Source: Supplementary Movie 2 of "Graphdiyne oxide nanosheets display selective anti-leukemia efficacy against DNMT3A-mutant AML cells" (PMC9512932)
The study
The authors test how nanosheets of graphdiyne oxide (GDYO), a two-dimensional carbon material, act on human leukaemia cell lines with or without a mutation in the DNA methyltransferase gene DNMT3A. Graphene oxide (GO) is the comparison material.

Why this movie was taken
It is one of six live recordings of the actin cytoskeleton: OCI-AML3 (DNMT3A-mutant) and HL-60 (DNMT3A wild-type) cells, each given PBS, GDYO or GO. This one is OCI-AML3 with GDYO. The cells express Lifeact-tdTomato, which labels filamentous actin, and were attached to fibronectin-coated glass. According to the methods, GDYO was added at time zero and TIRF images were taken every 10 min over 48 h. The file has far fewer distinct frames than that, so the real spacing of the frames is not known. Single panel, false colour; the colour scale is not given, but blue to purple to orange probably means low to high fluorescence. No clock or scale bar is printed.

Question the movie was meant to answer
Does the filamentous actin signal in an OCI-AML3 cell change, or stay the same, during exposure to GDYO?

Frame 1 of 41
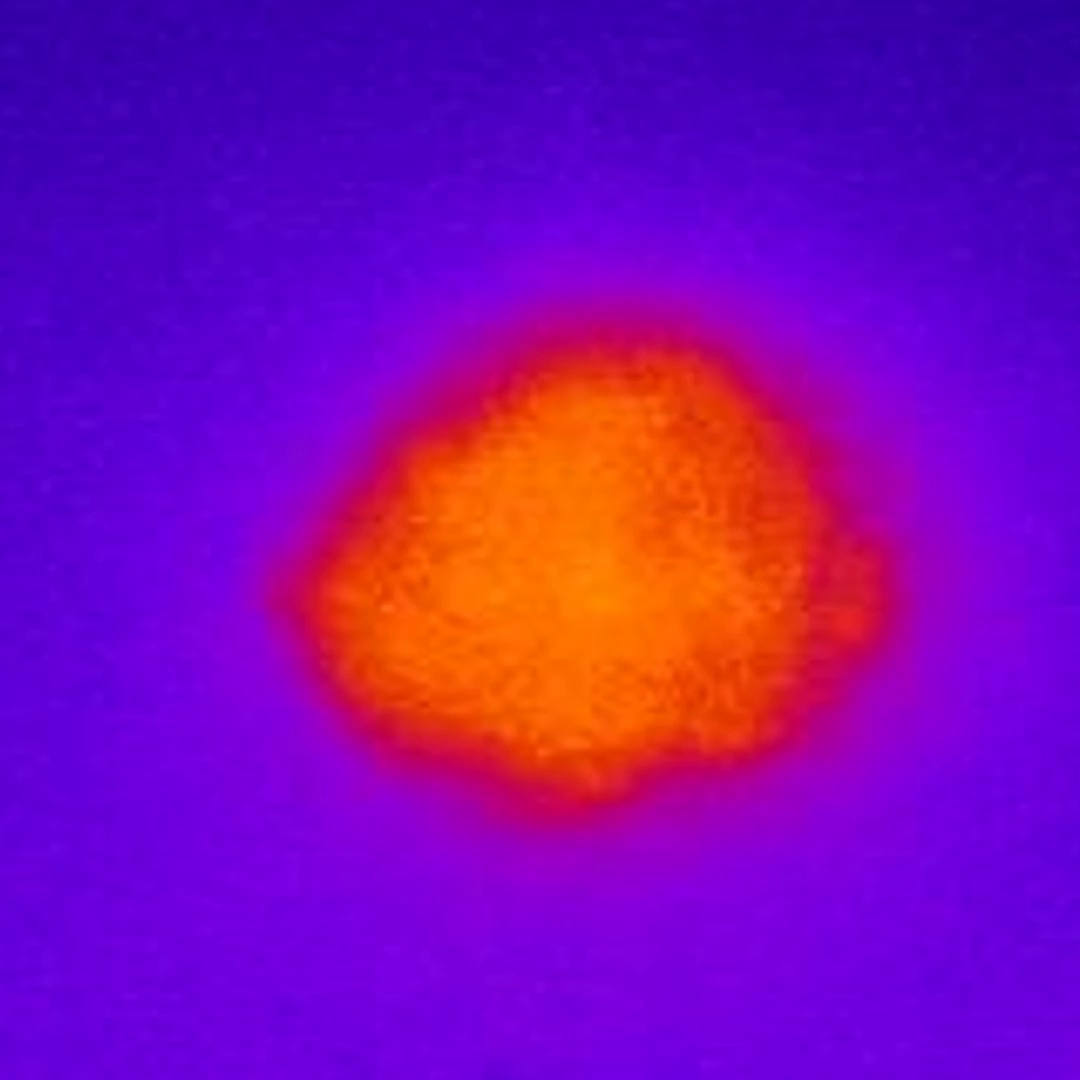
This is a single human OCI-AML3 leukaemia blast, a DNMT3A-mutant cell that normally grows in suspension but is held here on fibronectin, probably through its β1 integrins. OCI-AML3 cells bind fibronectin well, but leukaemia-cell contacts resemble immature focal adhesions: they lack talin, paxillin and vinculin, turn over readily and are not tied to actin fibres (PMC7834095). The actin that matters here is therefore mainly a thin cortex, where Arp2/3 and formins build filaments, cofilin takes them apart and myosin II tensions the network. This turnover sets cell shape, spreading and membrane protrusion. Lifeact-tdTomato binds filaments reversibly, so its signal in the TIRF layer reports F-actin near the glass, though it also depends on probe level, unbound probe and how closely the membrane sits to the substrate. The experiment asks whether GDYO nanosheets, which could act at the cell surface or after uptake, disturb this balance.

At the start, the cell has a broad adherent footprint filled with strong Lifeact signal, highest near the middle and weaker toward the rim. The outline is irregular, with a pointed corner on one side and a small, dimmer lobe on the opposite side, probably local protrusions or less closely attached edge. No stress fibres or discrete adhesion-linked bundles are resolved, which fits a cortical meshwork, although the blur and surrounding glow could hide fine structure. This is the actin-rich baseline; one frame cannot yet show any response to GDYO.

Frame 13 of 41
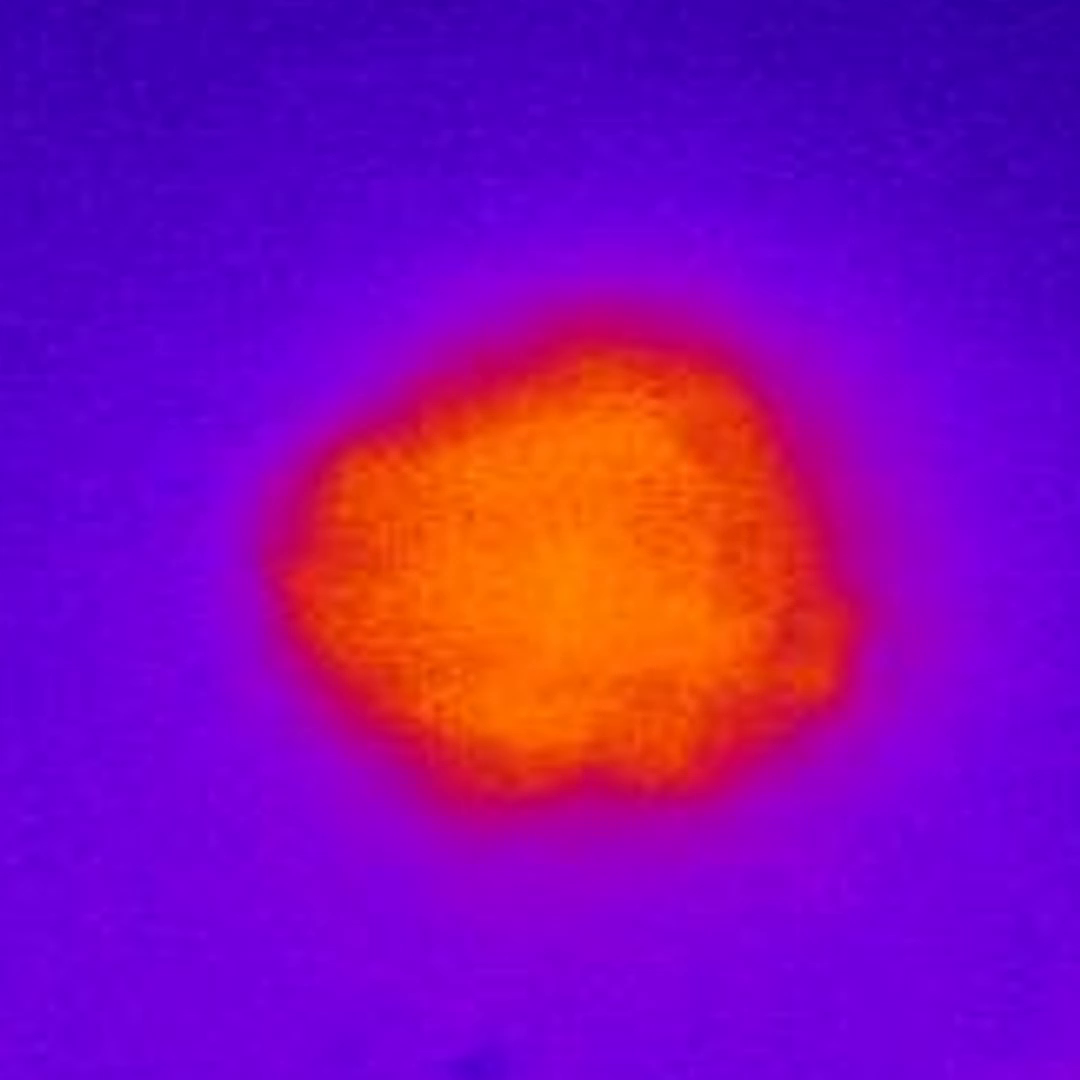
The cell has turned on the fibronectin while keeping its F-actin. The pointed corner, the side lobe, and the marginal bulge with its neighbouring notch all sit about 12° further around the rim in one rotational sense, so most of the changed outline is the same shape in a new pose. The cell probably pivots on short-lived contacts, which suits leukaemia-cell adhesions that are not anchored to actin fibres.

Some true edge remodelling remains once the turn is allowed for. The pointed corner broadens into a blunter, actin-containing lobe, and the small side lobe looks a little brighter, so Arp2/3-driven protrusion or closer settling onto the glass is possible there. The footprint stays about the same size, so the cell neither spreads nor rounds up.

Lifeact signal stays as strong as at the start, so the cell shows no F-actin loss so far. Turning and edge movement like this need no GDYO effect; the PBS cell is the necessary comparison.

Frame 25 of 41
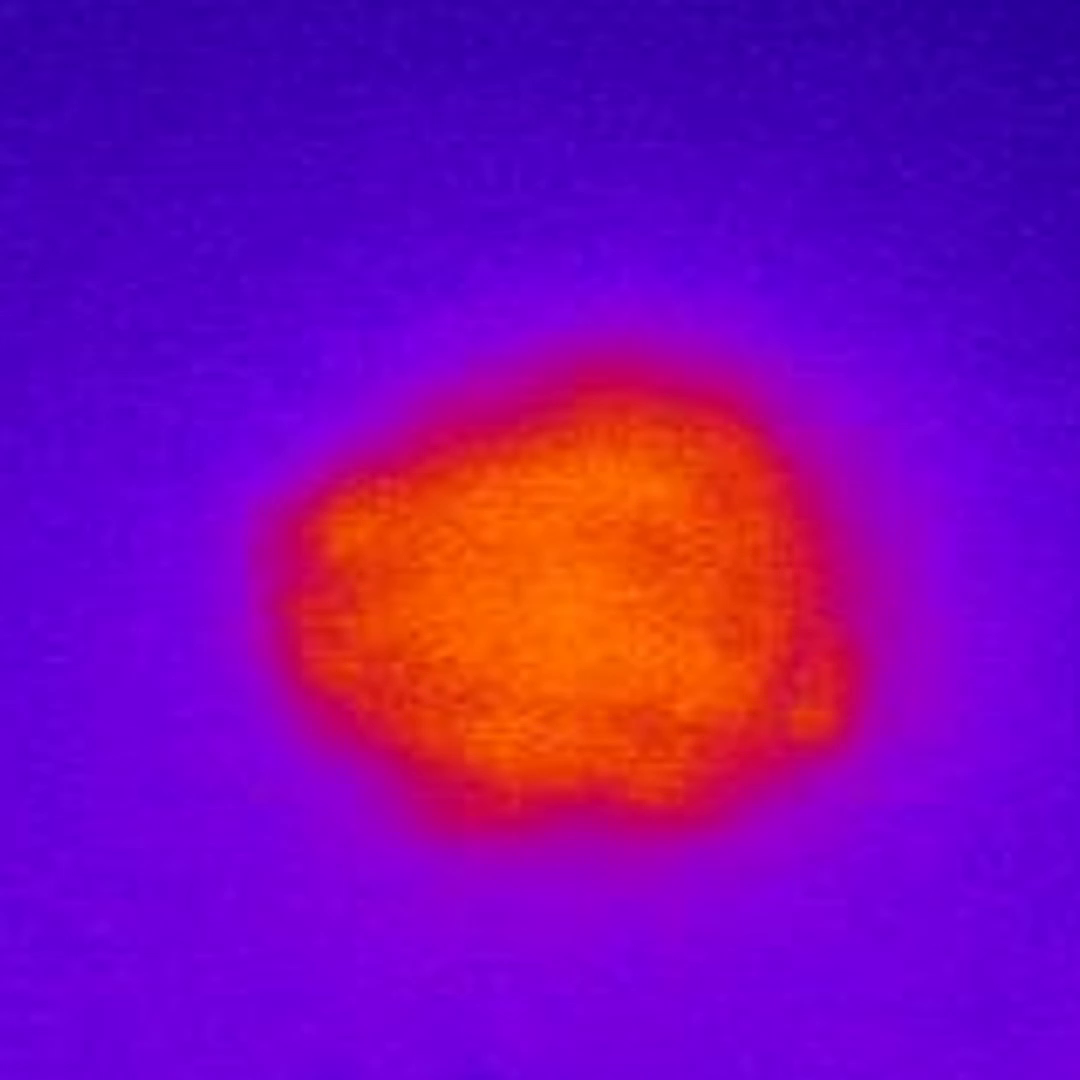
The F-actin signal is now beginning to fall modestly while the cell keeps its adherent shape. Lifeact is weaker over much of the footprint, and the strong central zone has become smaller and patchier, with dimmer areas toward the flanks. The cell probably has somewhat less filament near the glass, as would happen if cofilin-driven disassembly began to outpace Arp2/3 and formin assembly. Bleaching of tdTomato, loss of probe or slight lifting of the membrane out of the TIRF layer would look similar, and the surrounding glow has dimmed slightly too, so GDYO cannot yet be named as the cause.

The two bulges, their notch and the small side lobe all persist and have shifted together in one direction, which points to stage drift or whole-cell displacement more than to new protrusion. The flank opposite the notch has moved slightly further inward, so any true retraction is small. The cell has not collapsed, rounded up or detached.

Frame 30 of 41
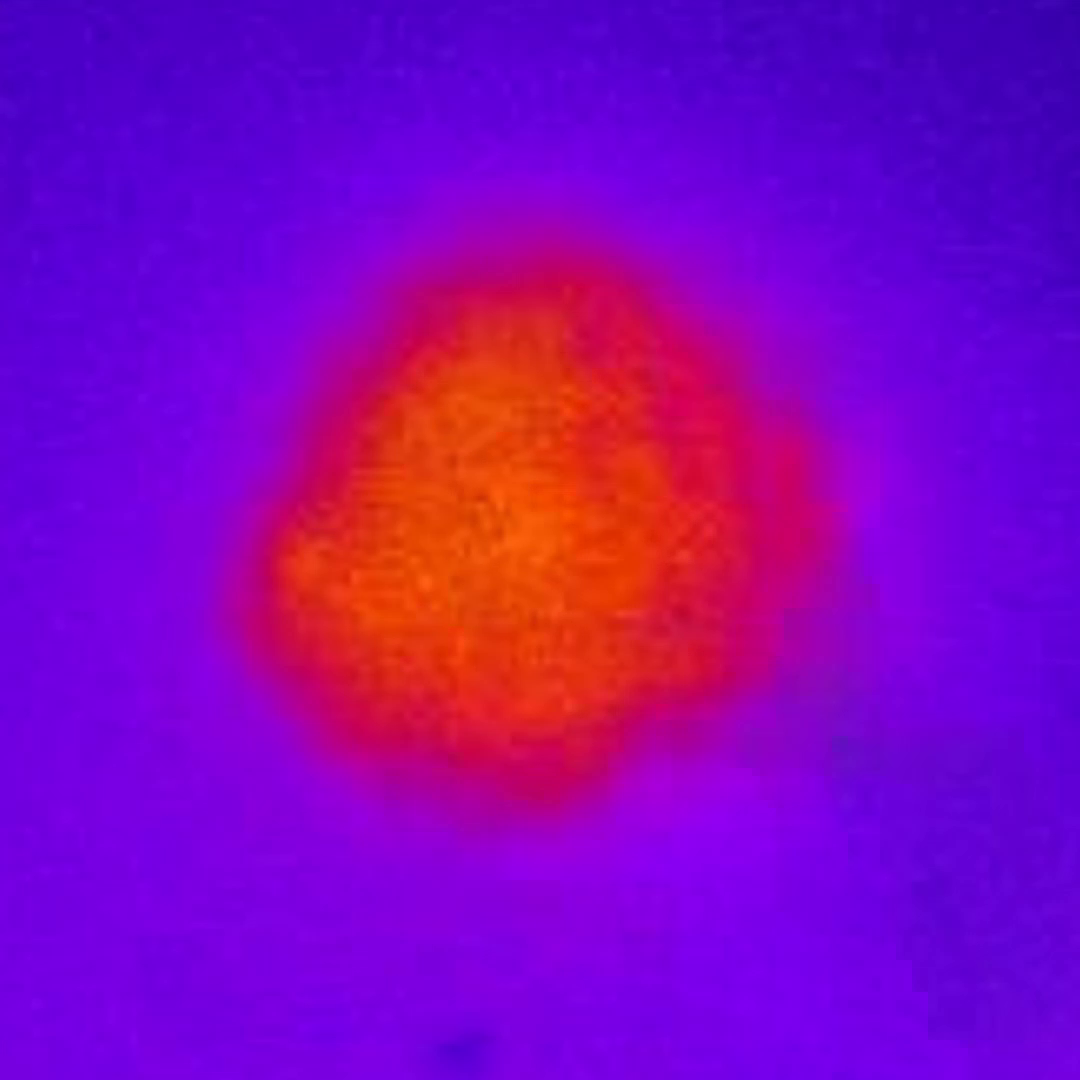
The cell abruptly turns back early in this interval, then loses Lifeact signal more gradually. The pointed flank, side lobe and marginal notch all move about 28° around the rim together, opposite to the turn seen earlier and larger than it, while the dark background spot shows no such rotation. The cell therefore seems to rock on the fibronectin, perhaps as short-lived integrin contacts release and reform. This need not be a response to GDYO: the study's PBS-treated OCI-AML3 cell also turns by 12 to 30° between images without losing signal.

The footprint then looks about a tenth larger for two frames, with a brighter surrounding glow, and returns to its earlier size by the end. A focus change or brief flattening fits better than lasting spread. No further net turn follows.

F-actin signal falls across the whole footprint, somewhat more on the flank bearing the side lobe and least in the centre. The surrounding glow does not fall to match, so uniform bleaching or dimmer illumination alone fits poorly. Local filament disassembly is one explanation, but that flank may also be lifting from the glass. The cell stays attached.

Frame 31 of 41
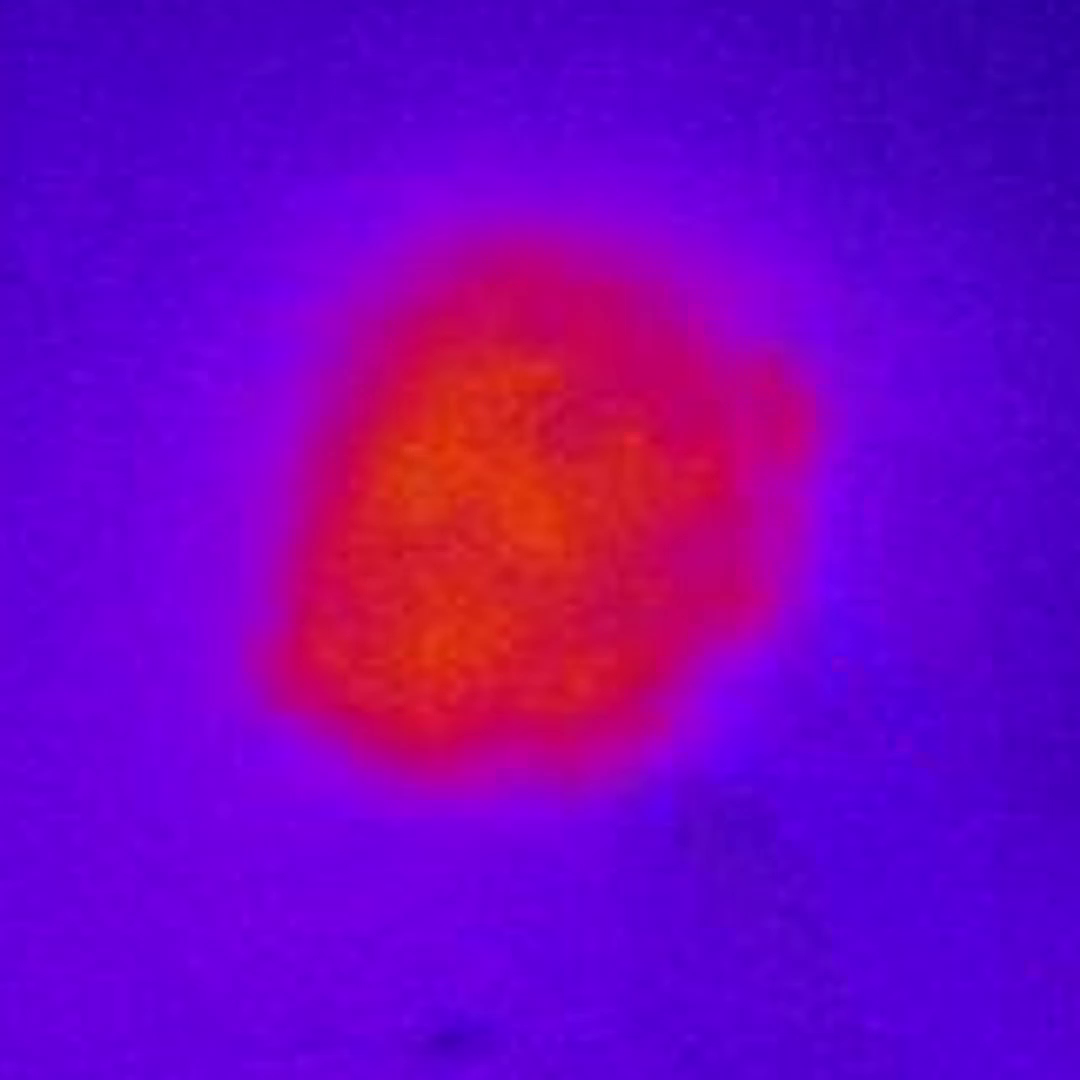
The cell shifts its pose again in this single frame step, while its F-actin signal drops more sharply than before. The pointed corner and the dim side lobe, on opposite flanks, both move around the rim in the same rotational sense. The dark background spot barely moves, so the cell itself has probably pivoted on the fibronectin rather than the stage drifting. The margin between them is redrawn as shallow bulges, and the footprint becomes slightly smaller, consistent with some attachments releasing and actomyosin drawing the edge in.

Lifeact weakens across the footprint, and the once continuous strong central zone breaks into patches. This suggests uneven thinning of the basal actin network, or parts of the membrane lifting beyond TIRF reach. The surrounding glow also dims, so bleaching or lower illumination may contribute, though neither explains the patchiness or movement. The cell remains attached, and a GDYO effect is plausible but not established.

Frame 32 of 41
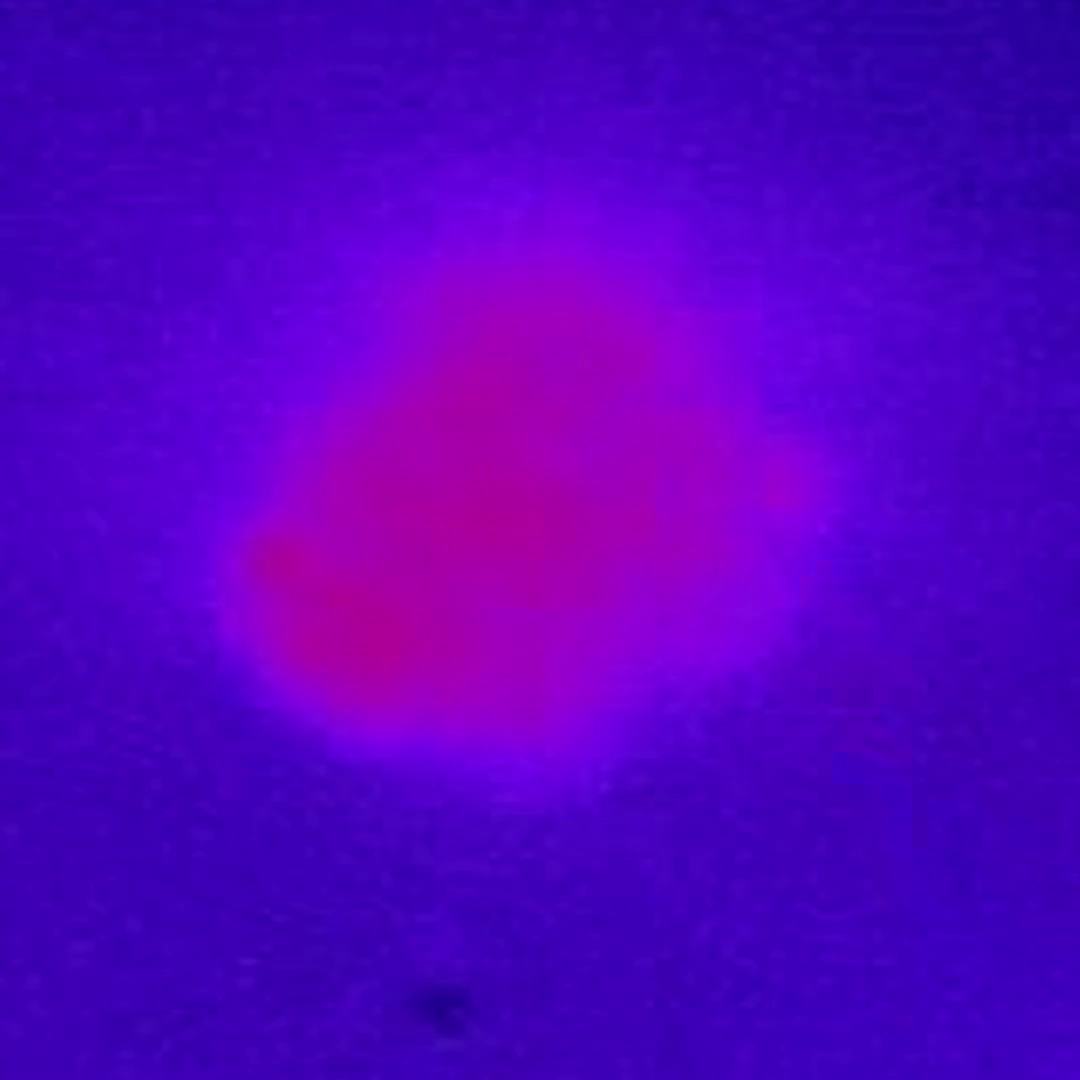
The cell now loses about half of its remaining Lifeact signal in one frame step, the steepest fall so far. The strong central patches disappear, leaving a weak, nearly even signal. The loss is similar on all flanks, but a compact spot and a neighbouring patch at the pointed flank keep slightly more, so some F-actin may persist where that edge stays close to the fibronectin.

The glow around the cell falls by about the same proportion. If that glow is scattered or out-of-plane light from the cell, the whole cell has lost fluorescence, as when bleaching occurs or probe leaks through a damaged membrane; if not, weaker illumination would do the same. Net filament disassembly, with cofilin-type severing outpacing assembly, remains possible but would not by itself remove the probe. The rim is no softer than before relative to its contrast, so simple defocus or lifting beyond TIRF reach explains this step less well.

The cell also swings back. The pointed corner and side lobe move about 20° around the rim in the sense opposite to the previous step, nearly restoring the pose before it, while the background spot shifts far less. The margin between the pointed flank and the adjoining crest draws inward. The cell is weakened in signal but still present, and survival cannot be judged from Lifeact alone.

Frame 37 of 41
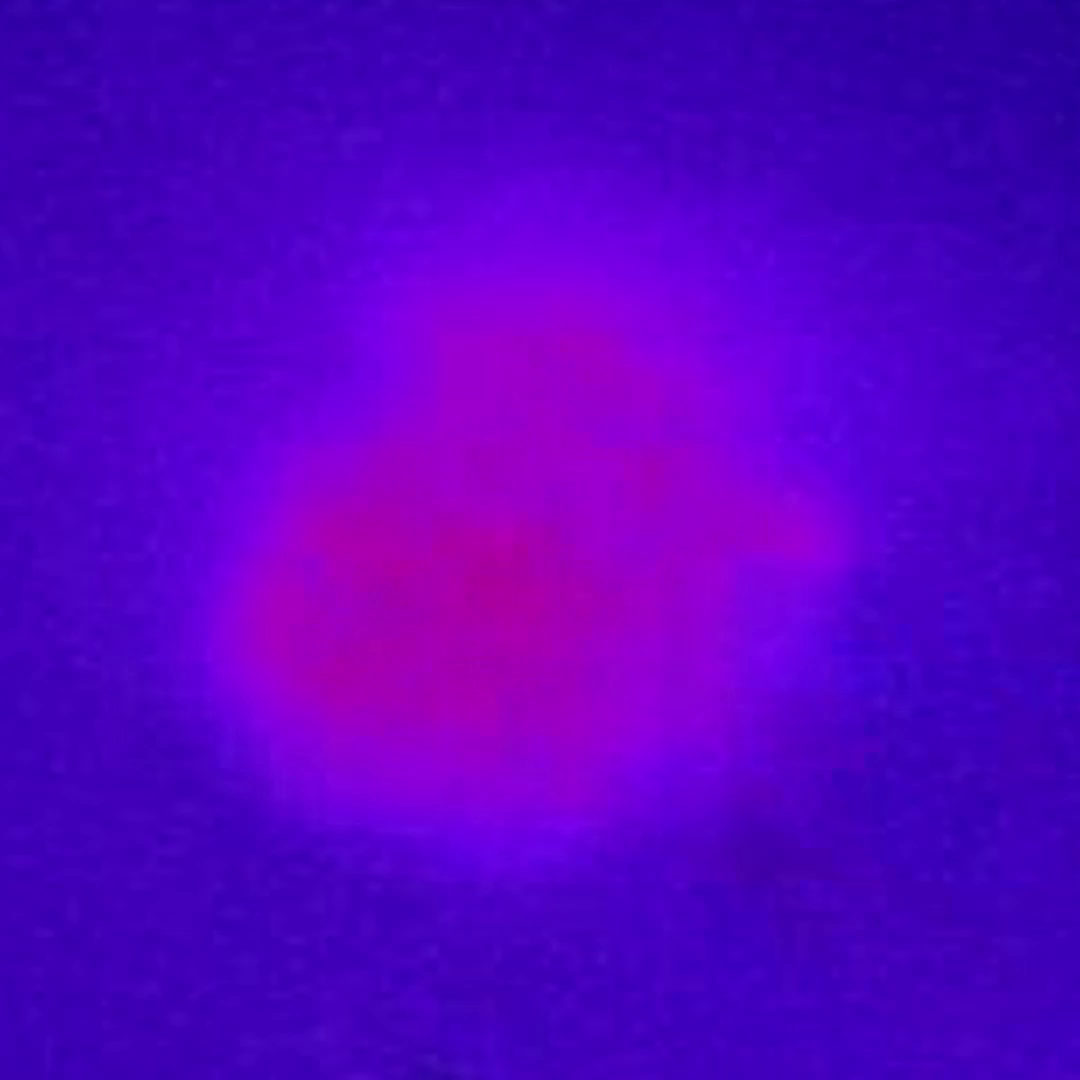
The cell's F-actin signal now settles at a low level, with neither recovery nor further collapse. Lifeact drifts down only slightly overall. At frame 34 it brightens a little, the surrounding glow brightens with it, and the visible footprint becomes about a sixth smaller; all three reverse by the next frame. That brief change is probably optical, though a short contraction cannot be excluded. Because the signal stays low throughout, the earlier steep fall was not a one-frame defocus. A sparser basal actin network, lasting separation from the glass and probe loss or bleaching all remain possible.

The remaining signal sits mainly in the centre and the formerly pointed flank, whose compact bright spot has blended into a broader patch. The rocking has stopped: the cell now turns by no more than about 3° between frames. It still shifts in position, and the background spot follows that only in part, so some of the movement may be the cell's own. By the end, the side lobe stands out as a short point because the margin beside it has dimmed or drawn in, possibly where a remaining attachment holds while neighbouring cortex withdraws. The cell has not detached or fragmented, and its viability remains unknown.

